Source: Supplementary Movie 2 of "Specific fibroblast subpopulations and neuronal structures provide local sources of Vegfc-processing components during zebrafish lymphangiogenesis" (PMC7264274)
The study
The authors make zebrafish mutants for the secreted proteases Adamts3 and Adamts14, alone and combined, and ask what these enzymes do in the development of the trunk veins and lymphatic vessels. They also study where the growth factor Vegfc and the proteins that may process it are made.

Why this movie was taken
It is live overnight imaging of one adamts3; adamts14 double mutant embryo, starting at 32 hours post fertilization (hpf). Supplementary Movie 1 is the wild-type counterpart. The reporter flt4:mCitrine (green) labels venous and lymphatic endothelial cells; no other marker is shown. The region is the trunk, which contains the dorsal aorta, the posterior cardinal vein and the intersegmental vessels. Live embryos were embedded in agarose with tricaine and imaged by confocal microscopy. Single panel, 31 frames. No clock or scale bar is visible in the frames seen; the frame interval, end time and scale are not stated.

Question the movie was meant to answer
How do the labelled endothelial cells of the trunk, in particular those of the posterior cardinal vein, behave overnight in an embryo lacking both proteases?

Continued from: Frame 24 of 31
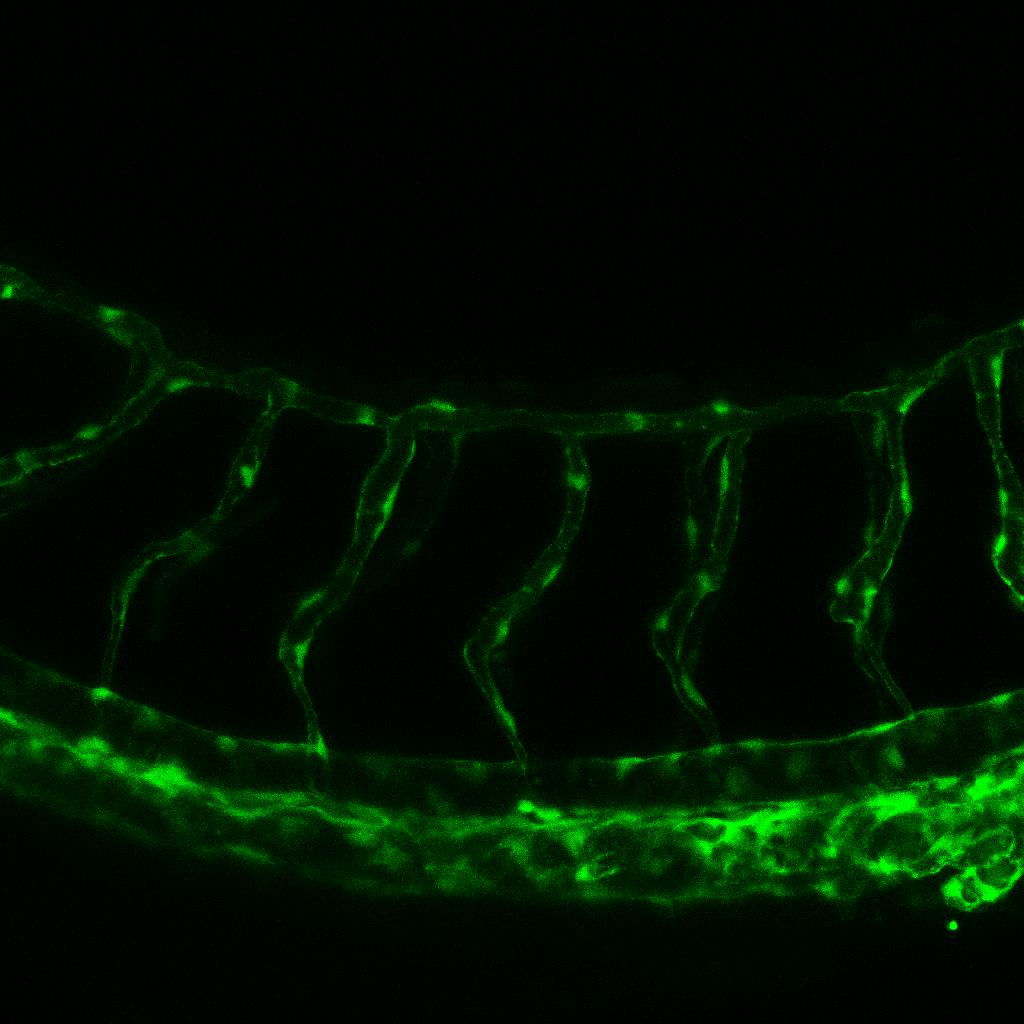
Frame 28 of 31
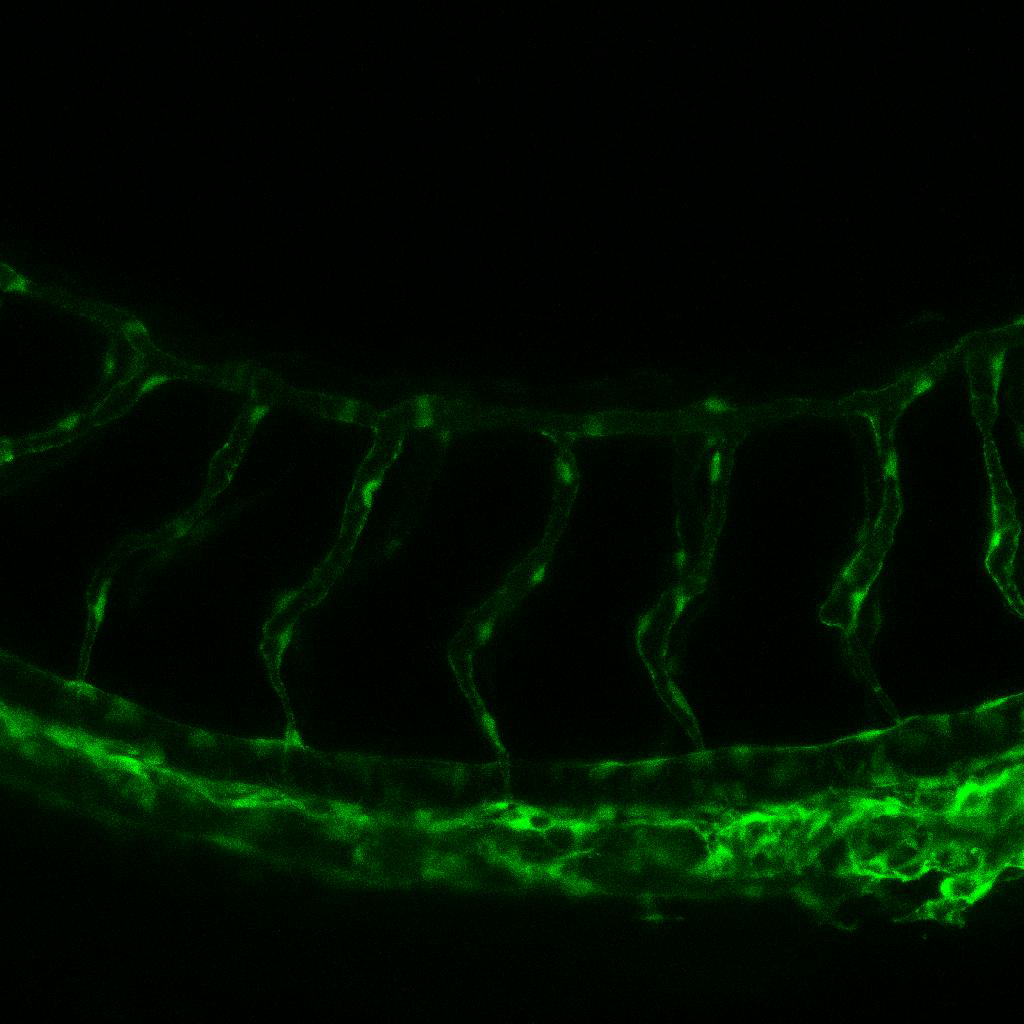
The mid-field intersegmental vessel now appears continued down across the aorta to the vein. From a barely visible thread just after the last break, a slender link becomes continuous from the root to the knob on the dorsal venous wall, in line with the vessel's own walls and with a hint of paired edges. Its continuity with the vessel favours a descending intersegmental process, or an intersegmental–venous connection, over a sprout climbing from the vein; a root attached to the aorta's flank or an aortic cell edge remains possible. No cell body lies in it, whereas wild-type connections are broad and bright and carry cells.

The vein keeps remodelling. A ring-like space appears beside the knob, and a broader, dark space opens tailward of it, probably as channels enlarge, though focal shift may contribute. Fine, wispy processes now fringe the tailward plexus over the lower aorta, and labelled strands project from its ventral side as the former rings there become compact. These cells may be exploring, perhaps under cues other than Vegfc, but none passes the aorta dorsally. The intersegmental tubes remain largely stable, so the shortage looks specific to productive dorsal venous sprouting.

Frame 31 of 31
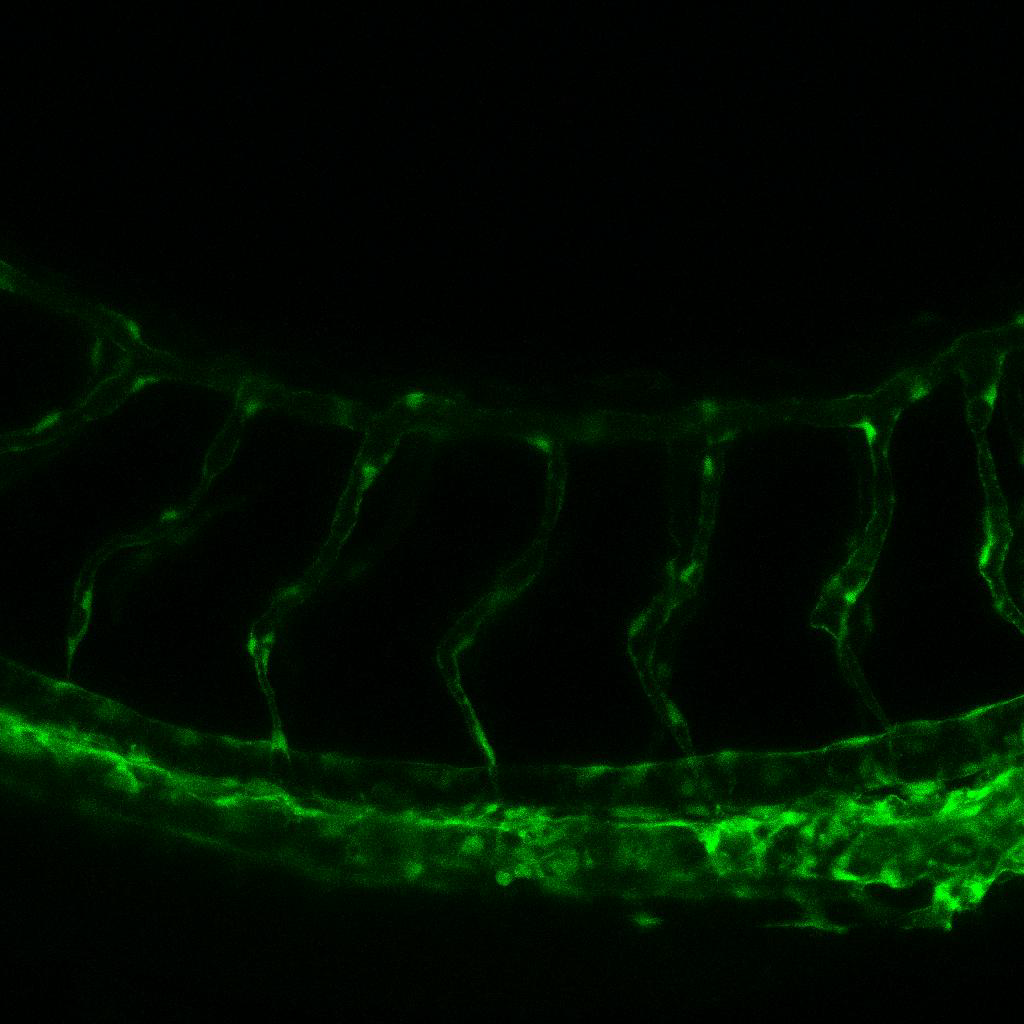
The movie ends with the venous cells still active but none definitely leaving dorsally. The vein's mid-field ring-like space fills with mottled label, and the tailward plexus keeps rearranging around dark spaces. A ventral strand lengthens toward the head beneath the plexus and a separate spindle-shaped cell lies below the vein, so outward extension is not wholly blocked. Rounded labelled bodies appear near the ventral mid-field wall and change place between frames; they could be rounded endothelial cells, fragments or moving cells.

The mid-field link shows paired walls across the aorta at frame 29 and dims afterwards, but still spans toward the vein at the end. It carries no cell body; a thin intersegmental–venous connection is plausible but unproven. The second vessel from the head end pinches its hollow base into a solid spike on the aorta, as if its lumen collapses there.

The other intersegmental tubes persist, with labelled cell bodies gathering at two roofline junctions. In the wild-type movie, by the same frame, broad venous connections and a continuous string of vein-derived cells along the myoseptum are present; this embryo has no such string. This fits a selective loss of dorsal venous sprouting, probably because Vegfc is insufficiently activated without Adamts3 and Adamts14, though Vegfc processing is not visible.

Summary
Trunk vessels form in two waves. Aortic sprouts first build the intersegmental and dorsal anastomotic vessels, largely under Vegfa. In wild type, Vegfc–Flt4 signalling then sends venous cells dorsally to make intersegmental veins and lymphatic precursors.

This embryo completed the first wave. From 32 hpf (frame 1) to frame 5, tip cells bridged the dorsal gap over a mid-field vessel that lagged behind. By frames 12–16 many intersegmental vessels showed paired walls around dark cores, suggesting lumens. The mid-field vessel touched the roofline by a thin bridge from frame 17 and opened a wide neck into it by frames 22–24. The posterior cardinal vein rearranged its tailward plexus throughout, opening larger spaces by frame 24 and bearing ventral strands at the end. One mid-field contact between root and vein formed and broke (frames 21–24); a slender link in line with the vessel then spanned the aorta from about frame 27 to the end. No cell body was seen climbing either. Frame interval and final age are unstated.

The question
Venous cells remain active but produce no definite dorsal sprout, while aortic sprouts connect and open. The wild-type movie, also 31 frames from 32 hpf, shows what is missing: vein cells span the aorta beneath several vessels by frame 8, lie along the horizontal myoseptum by frame 16 and form a nearly continuous string there by frame 24. The mutant has no such string at any time, so normal depth or timing of imaging is an unlikely excuse, provided the two frame intervals match. The late mid-field link may be a thin intersegmental–venous connection, so the block need not be absolute for vein contact.

A selective defect in Vegfc-dependent sprouting is the likeliest reading. Single mutants and more embryos are needed, because Vegfc processing, and each protease's separate role, cannot be seen here.

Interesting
The intersegmental vessels never gain the flt4-bright cells that wild-type vessels receive. In both movies overall signal falls, probably partly by bleaching. In the mutant, intersegmental signal relative to the vein hardly changes (about 0.7 to 0.55), whereas in wild type, counting the myoseptal cells, it roughly doubles (0.45 to 0.9) as the vein dims. This fits venous cells leaving the vein in wild type only. Photoconverting vein cells in both genotypes would test it.

Some vessels seem to loosen from the aorta without a venous sprout to replace that link. The second vessel's hollow base narrows to less than half its width between frames 15 and 31 and ends as a solid spike, and its far-side partner loses its lower segment (frames 12–22). Elsewhere, embryos lacking secondary sprouts after ccbe1 knockdown show such basal regression in about 38% of intersegmental vessels, interpreted as an early venous bias (PMC6737902). I am confident of the narrowing, less so of the far-side loss, which depth could mimic. A Notch reporter with flow imaging would test the idea.

The headward vein keeps a dorsal wall two to four times brighter than its ventral wall from frame 1, as wild type does, so this gross dorsal bias survives without the proteases. It does not show that cells are poised to leave; overlap with the aorta may contribute. Nuclear counts, Prox1 and phospho-Erk staining would separate failed specification from failed migration.

A ventral strand beneath the tailward plexus lengthens toward the head in frames 28–31. Ventral outgrowth may use another cue: caudal vein cells migrate ventrally, regulated by Bmp2b, in other work (PMC7518251). Small ventral spindles also appear in the wild-type movie, so this is probably not a mutant feature. Bmp inhibition would test it.

